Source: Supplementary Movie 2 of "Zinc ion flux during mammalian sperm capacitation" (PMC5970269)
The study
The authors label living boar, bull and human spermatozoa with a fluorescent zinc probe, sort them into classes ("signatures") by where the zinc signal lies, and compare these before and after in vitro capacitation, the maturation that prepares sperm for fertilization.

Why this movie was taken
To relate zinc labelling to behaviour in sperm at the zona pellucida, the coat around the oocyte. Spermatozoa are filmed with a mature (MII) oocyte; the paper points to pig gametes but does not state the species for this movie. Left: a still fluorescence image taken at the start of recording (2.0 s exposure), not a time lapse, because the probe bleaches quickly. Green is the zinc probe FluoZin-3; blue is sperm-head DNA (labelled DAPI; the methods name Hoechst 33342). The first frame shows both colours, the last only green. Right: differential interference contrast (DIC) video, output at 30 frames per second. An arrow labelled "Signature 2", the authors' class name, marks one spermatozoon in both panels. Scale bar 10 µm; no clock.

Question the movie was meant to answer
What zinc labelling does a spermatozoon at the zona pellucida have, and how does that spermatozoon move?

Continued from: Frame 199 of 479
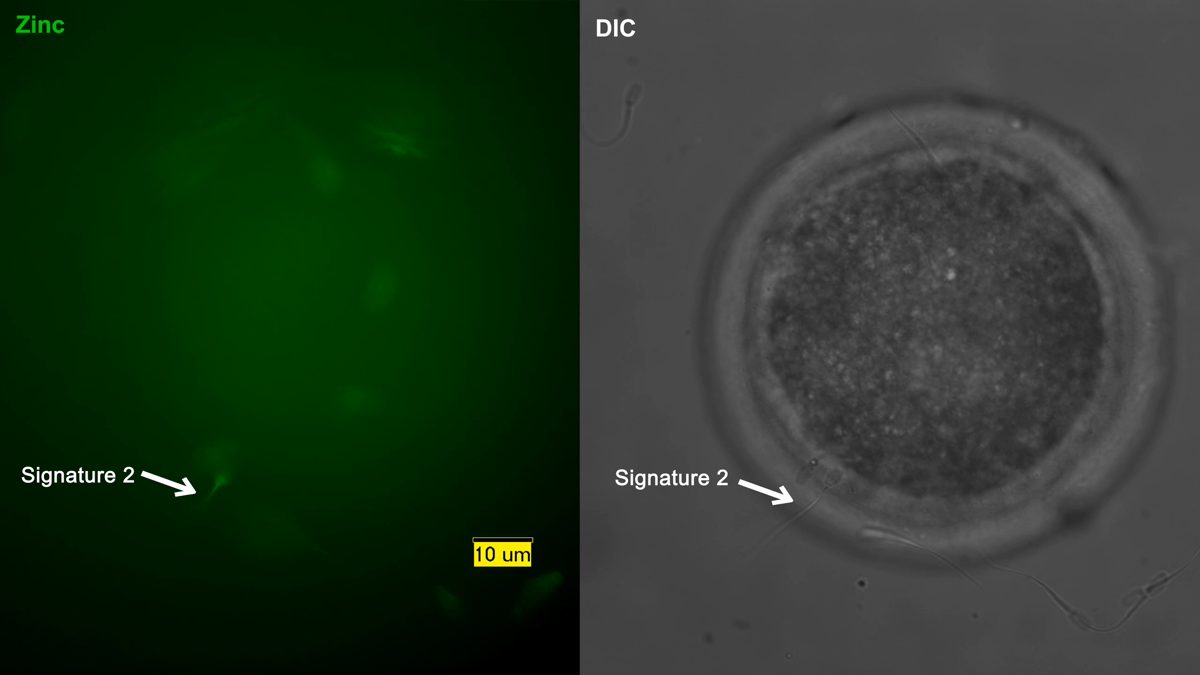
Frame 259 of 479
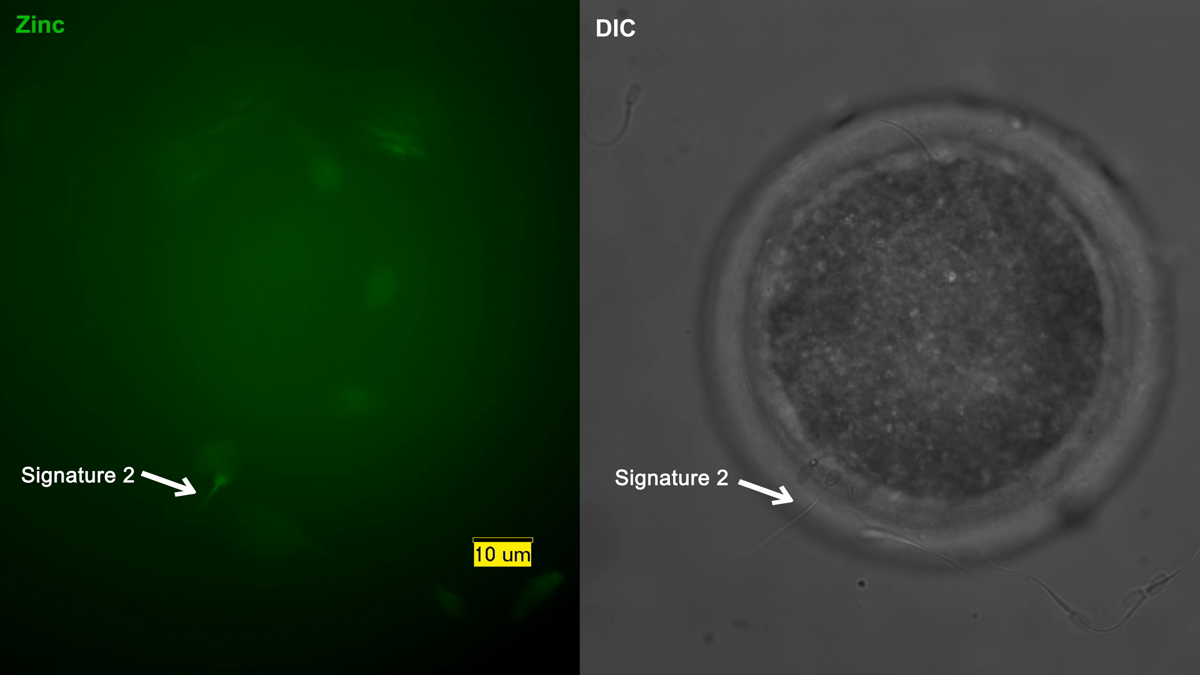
The marked spermatozoon beats continuously on its tethered head through this 2 s of playback. Its outer tail reverses more than twenty times, swinging between nearly straight and bowed mostly to one side, with no penetration or detachment. The sperm across the oocyte beats too, its outer tail flickering while its average posture shifts from straight to curved around a fixed inner end.

A third sperm, lying along the coat near the marked one, also trembles in the tail section that runs past the zona. The free sperm in the medium do not move, so the moving tails are those of sperm at the coat. Zona contact could favour or select motile cells, or the still ones may simply be dead or stuck.

These strokes repeat those of the earlier passes, so they add detail but no new time. The sperm with the Signature 2 zinc pattern thus shows sustained tethered beating, active but with shallow bends. The ooplasm's pattern changes gradually while its outline holds.

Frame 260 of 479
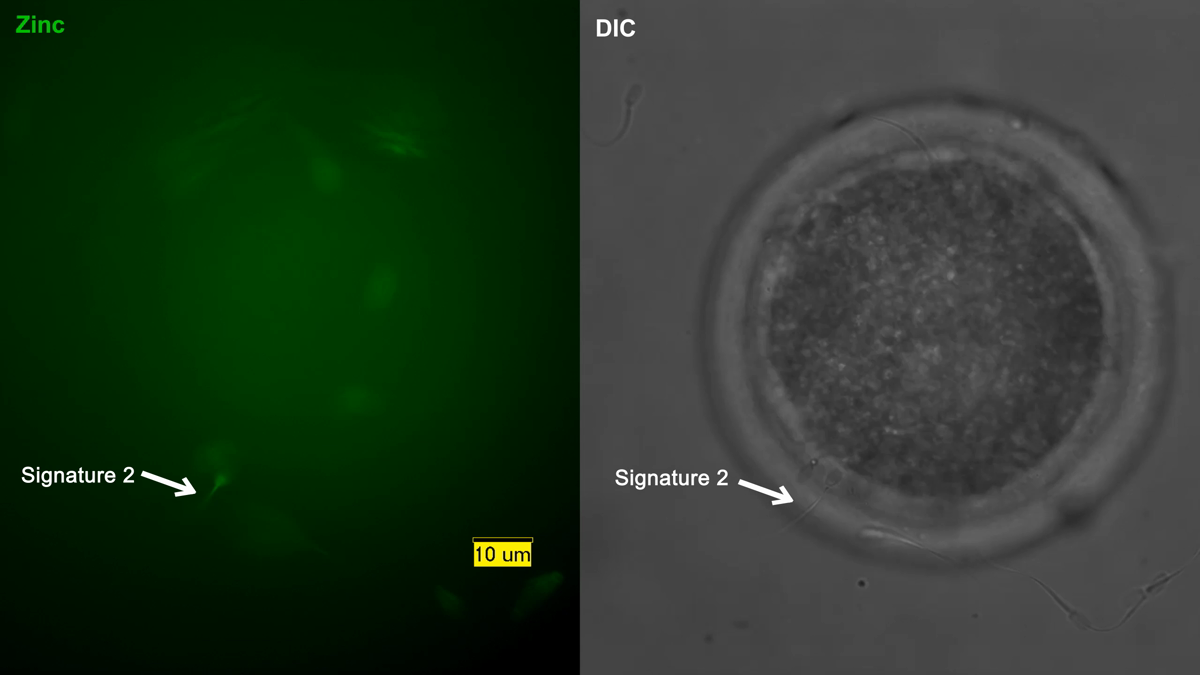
The spermatozoa make no stroke in this single step of about 0.03 s at playback speed, as the clip restarts for the third time. The marked head stays at the zona and the flagellum next to it keeps its direction, while the outer tail fades and the oocyte's granules jump back to their opening pattern within a fixed outline. Organelles could not redistribute that fast, so this shows neither streaming nor egg activation.

The restart comes 86 frames after the second, which came 85 after the first, so each pass lasts just under 3 s. The sperm across the oocyte stays curved, its posture just after both earlier restarts too. The evidence for tethered beating by the marked sperm therefore rests on one short recording, though one that contains many strokes.

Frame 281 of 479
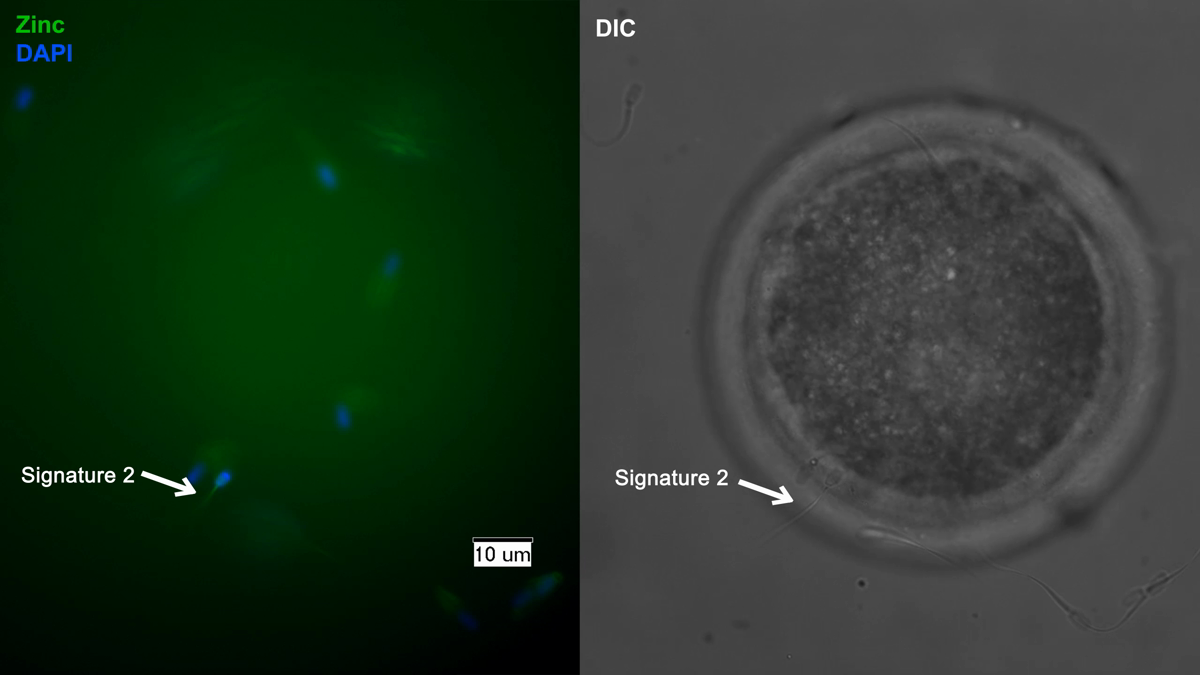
The tethered sperm beats again as the clip replays. Over about 0.7 s of playback the marked head stays at the zona while its outer flagellum flips from side to side about nine times, becoming visible farther past the coat as image detail recovers. The sperm across the oocyte alternates between curved and straight around a held inner end. Both repeat strokes seen after the earlier restarts, so they add no independent cycle.

The head DNA signal returns abruptly just after the third restart, in the same still image, so it is a display switch and not dye uptake. It again places DNA under the marked head's FluoZin-3 spot, as Signature 2 requires, and shows a second sperm's DNA close beside it. The blurred zinc nearby may therefore belong to that neighbour. The sperm across the oocyte also has DNA under its zinc signal. No penetration or release is seen.

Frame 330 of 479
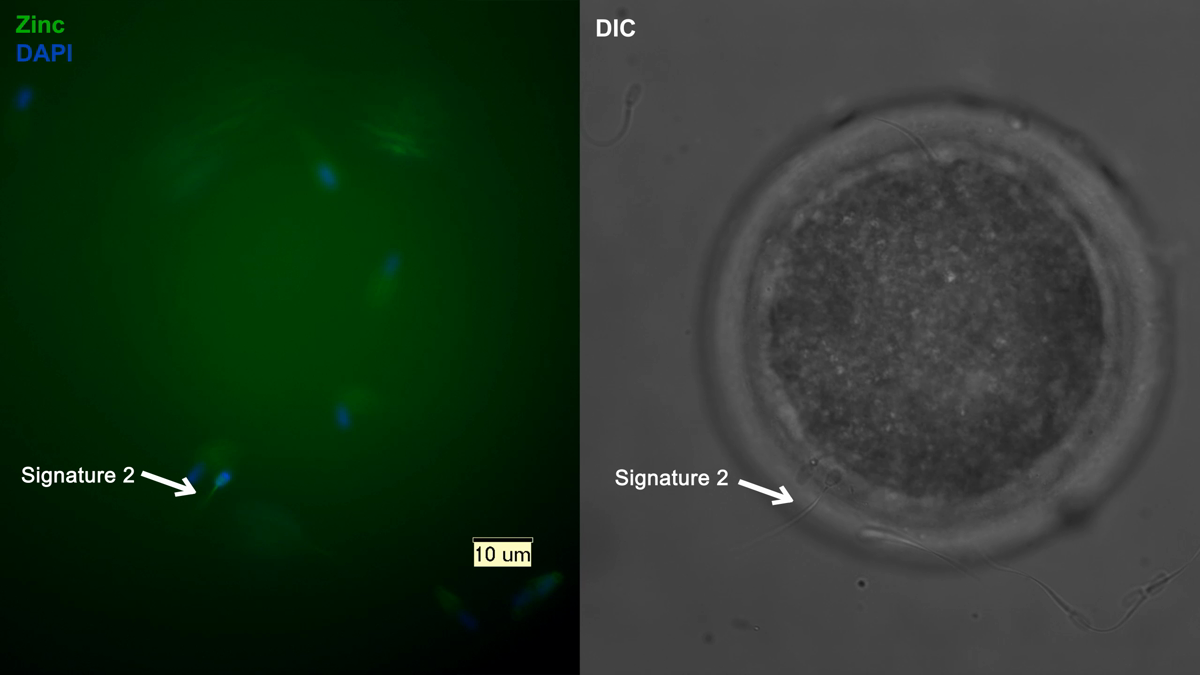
The tethered spermatozoa beat through this 1.6 s of playback. The marked head stays fixed at the zona while its flagellum flips between nearly straight and bowed more than twenty times. Across the oocyte, the other tail also flickers at its outer end as its average posture drifts into a curve around a held inner end. Both movements need dynein-driven sliding in the axoneme, and both repeat earlier passes of the clip.

The marked sperm makes no penetration or release. Its early, zinc-containing Signature 2 thus goes with an active, mostly one-sided but shallow tethered beat, which is compatible with motility beginning to hyperactivate. In reviewed work from the same group, Signature 2 is the hyperactivated state (PMC6321397).

Two oval outlines are clearer at the marked site, supporting a second sperm head beside the marked one. The DNA label is beginning to fade as it did near frame 75, which is a display transition, not a change in the sperm. The oocyte shows no visible activation response.

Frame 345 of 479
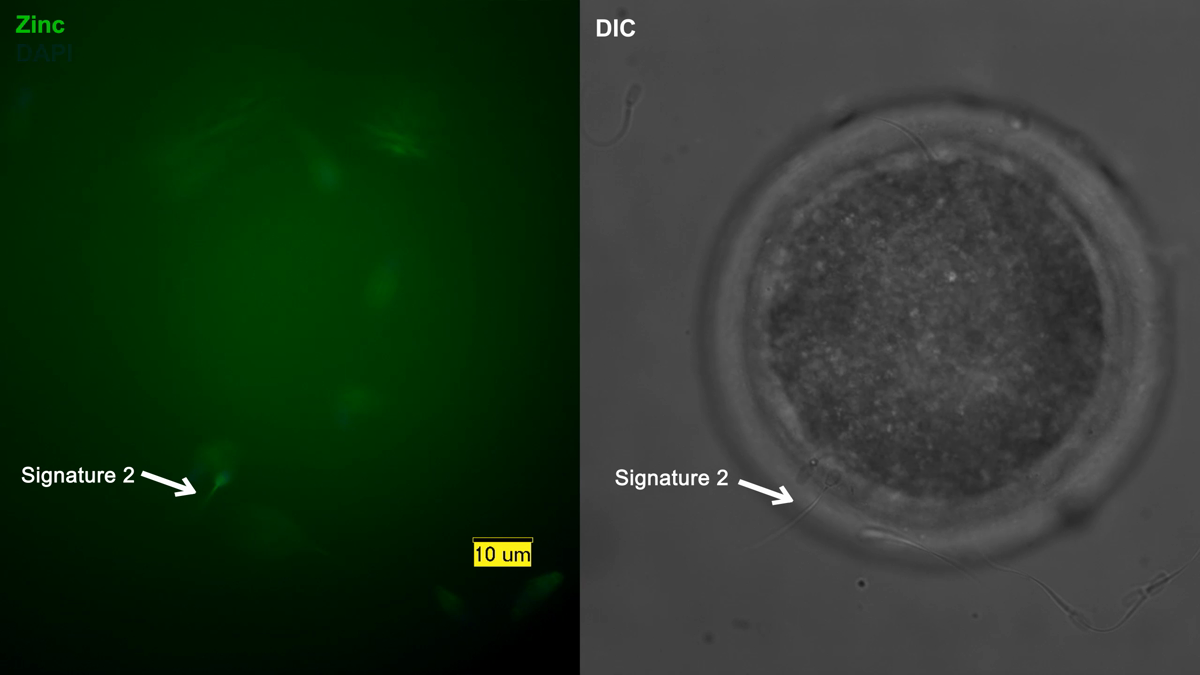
The marked spermatozoon stays tethered at the zona through this 0.5 s of playback, and its flagellum still moves, flipping between bowed and straighter postures a few times with smaller swings than before. The sperm across the oocyte holds its bend with little movement. This is the quieter late part of the replayed clip, and neither penetration nor release is visible.

As the DNA display fades, a compact FluoZin-3 spot remains at the marked head, with the streak running outward along the probable midpiece, as in Signature 2. Beside it, the second sperm's DNA fades without leaving a comparable spot, only diffuse probe haze nearby. That neighbour may hold less head zinc, but defocus or movement between exposures could also explain this. If so, sperm sharing one patch of zona may be at different stages of capacitation, though a single still cannot show zinc leaving a cell. The oocyte shows no visible response.

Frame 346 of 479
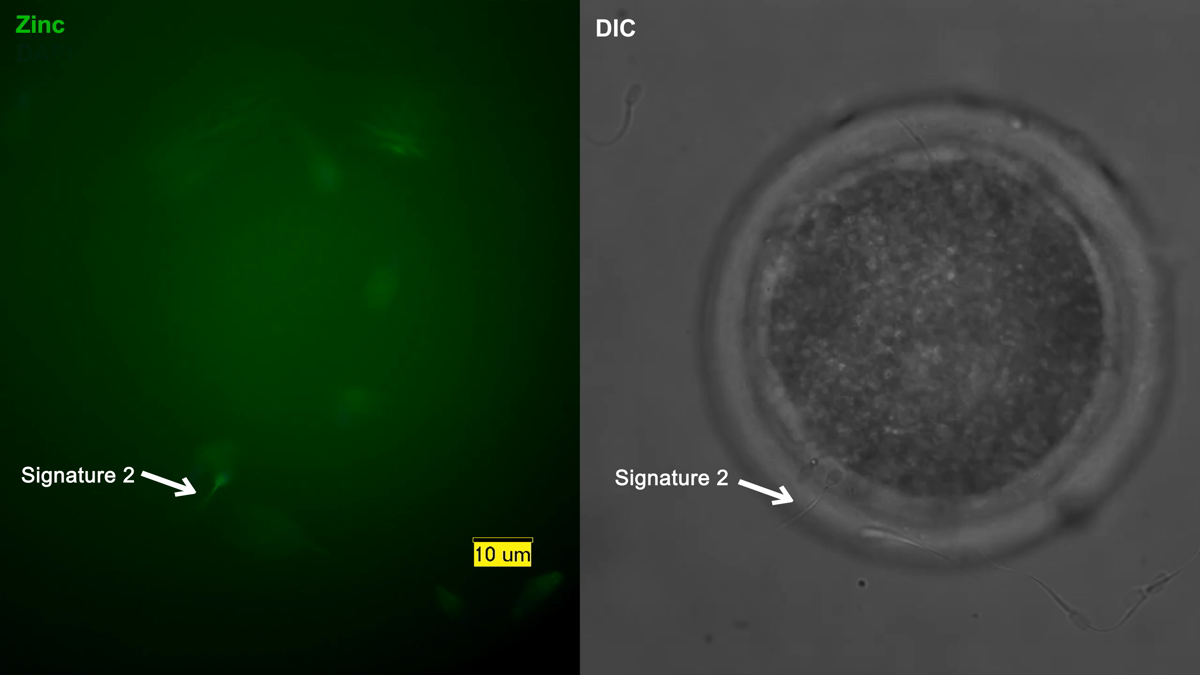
The marked spermatozoon stays tethered at the zona, and no stroke, penetration or release can be read from this single step of about 0.03 s at playback speed. Its head and the oval neighbour keep their places, and the flagellum next to the head keeps its direction. The outer tail fades as the whole ooplasm returns at once to its opening pattern, which is too fast for organelle transport. The inner tail of the sperm across the oocyte also stays put, while its outer curve is largely lost.

This fourth restart comes 86 frames after the third, following gaps of 85 and 86, so the DIC clip replays about every 2.9 s. The difference in tail postures across the join is an edit, not flagellar recoil. The evidence still amounts to one short recording, but in it a sperm with zinc in head and probable midpiece beats many times against a held head.

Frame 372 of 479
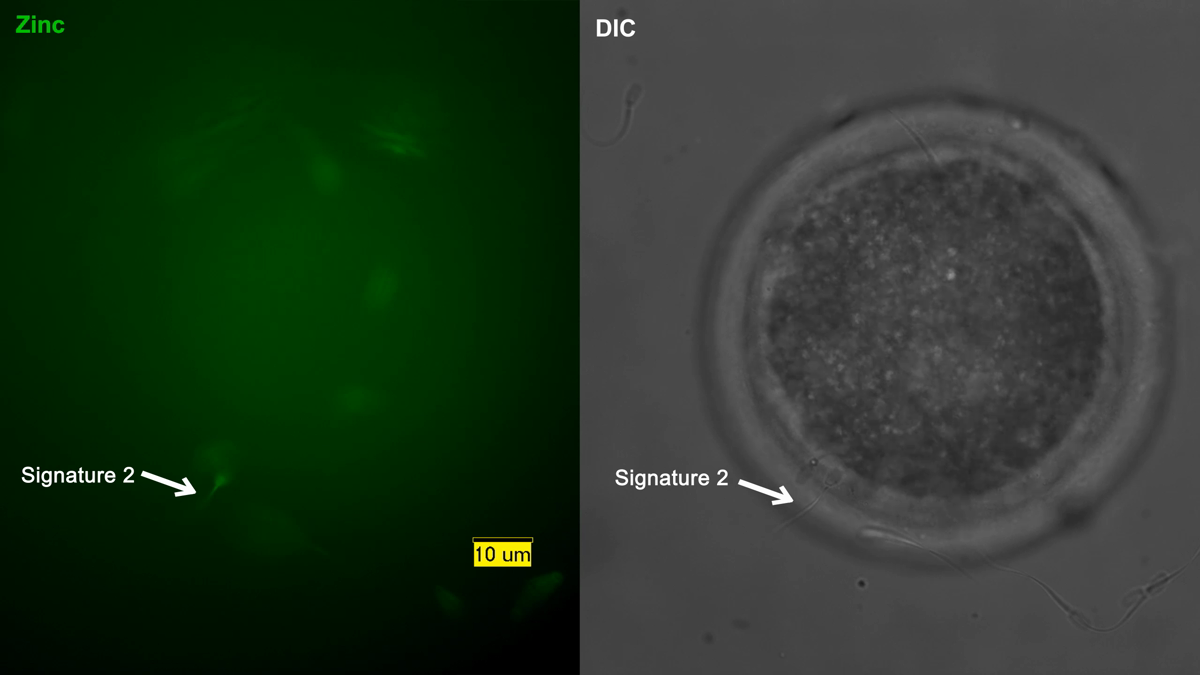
The attached spermatozoa beat again over this roughly 0.9 s of playback. The marked head and its oval neighbour stay put at the zona, while the marked flagellum flips between straight and bowed about a dozen times and becomes visible farther out as image detail recovers. Across the oocyte, the other tail alternates between curved and straight around a fixed inner end before lying mostly straight. The free sperm stay still.

The straightening on average falls at and just after each restart and is partly the edit, but the rapid reversals lie within the pass and are real return strokes. Dynein must therefore be working on both sides of each axoneme in turn, as in an ordinary flagellar beat, although both cells' bends are shallow.

The FluoZin-3 still is unchanged, so any zinc loss during tethering remains untested. Neither penetration nor release is visible.

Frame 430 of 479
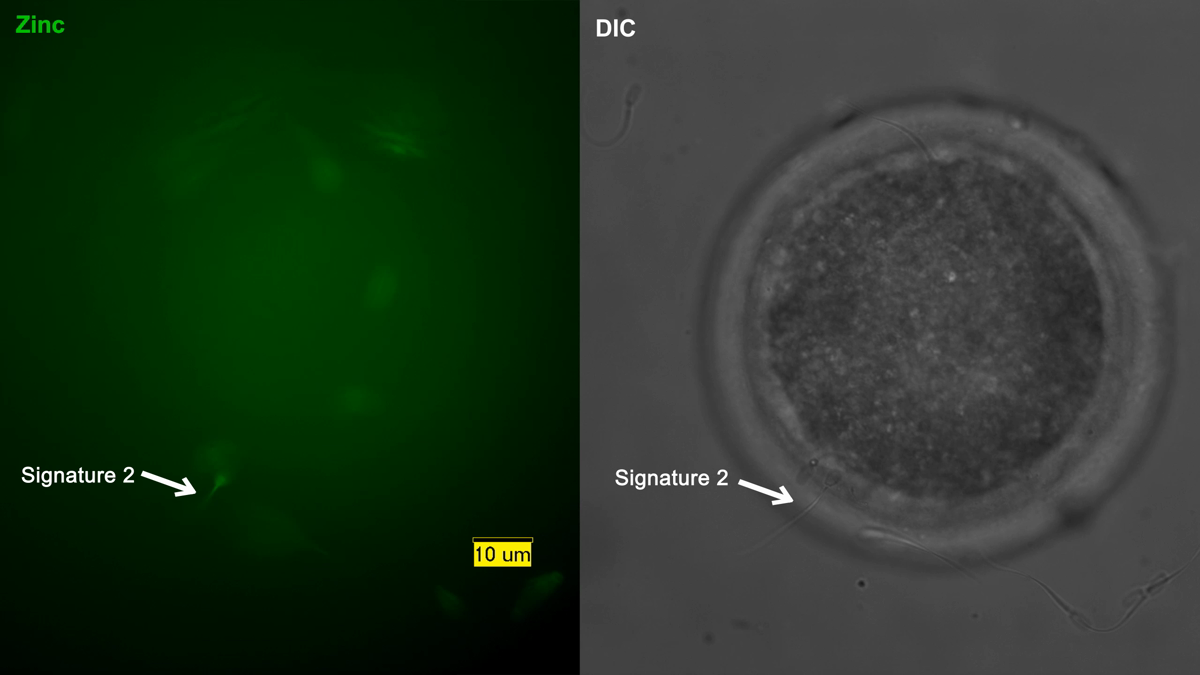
The attached spermatozoa beat throughout this 1.9 s of playback. The marked flagellum reverses more than twenty times around a fixed head, its outer part swinging by roughly a head length between nearly straight and bowed. Frames with two faint tail positions again show that the stroke is near or beyond what the video resolves. Across the oocyte, the other tail flickers at its outer end while its average posture shifts slowly from straight to curved, a drift in the base of the beat rather than a single slow stroke.

Motile mammalian sperm usually beat several times per second or faster, and these tails fit that if playback is near real time, so passive drift is an unlikely explanation for either cell. The repeated strokes belong to the same short recording.

Penetration and release are not seen. The ooplasm's pattern changes gradually while its outline and brightest granule hold, giving no clear sign of activation.

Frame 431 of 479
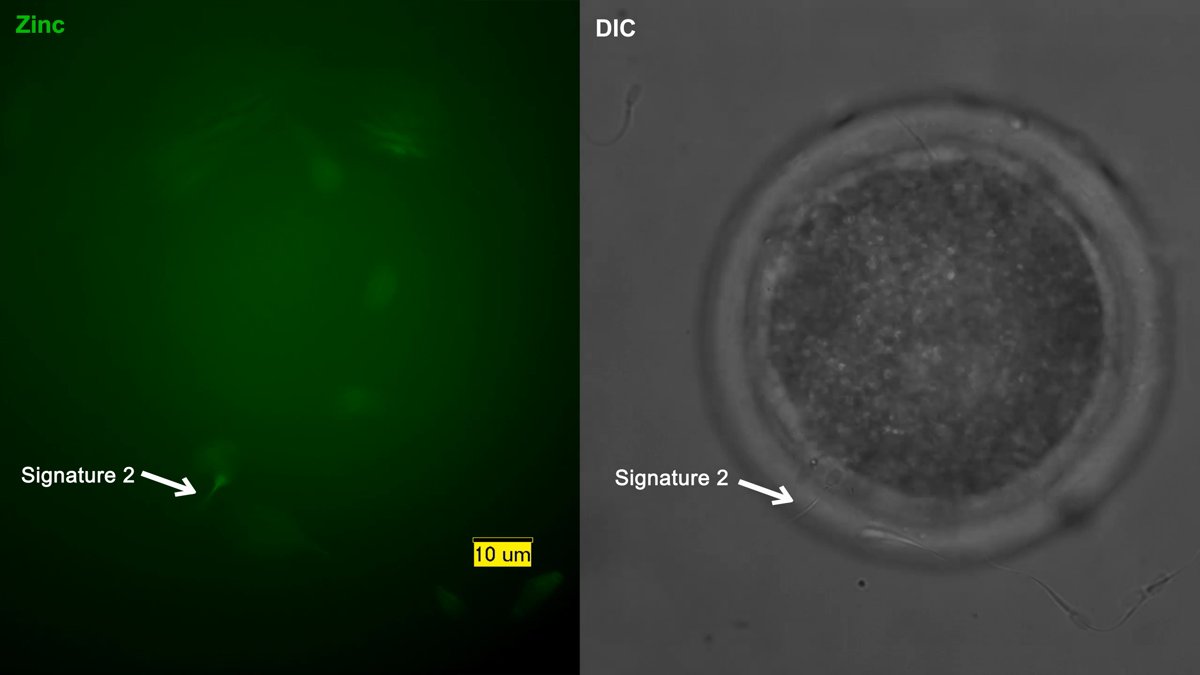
The attached spermatozoa make no stroke that can be credited to this single step of about 0.03 s at playback speed. The marked head and its oval neighbour stay at the zona, and the flagellum next to the marked head keeps its direction while its outer part disappears. Thin tails of other sperm fade too, and the whole ooplasm returns to its opening pattern within its fixed outline, so this is a restart with lost image detail, not beating or organelle transport.

Across the oocyte, the curved tail is replaced at once by a shorter, straighter segment. This is the fifth restart, 85 frames after the fourth, so that sudden straightening is an edit, unlike the rapid reversals within each pass. For the marked Signature 2 sperm, the evidence remains stable tethering with a sustained, shallow beat, without visible penetration or release.

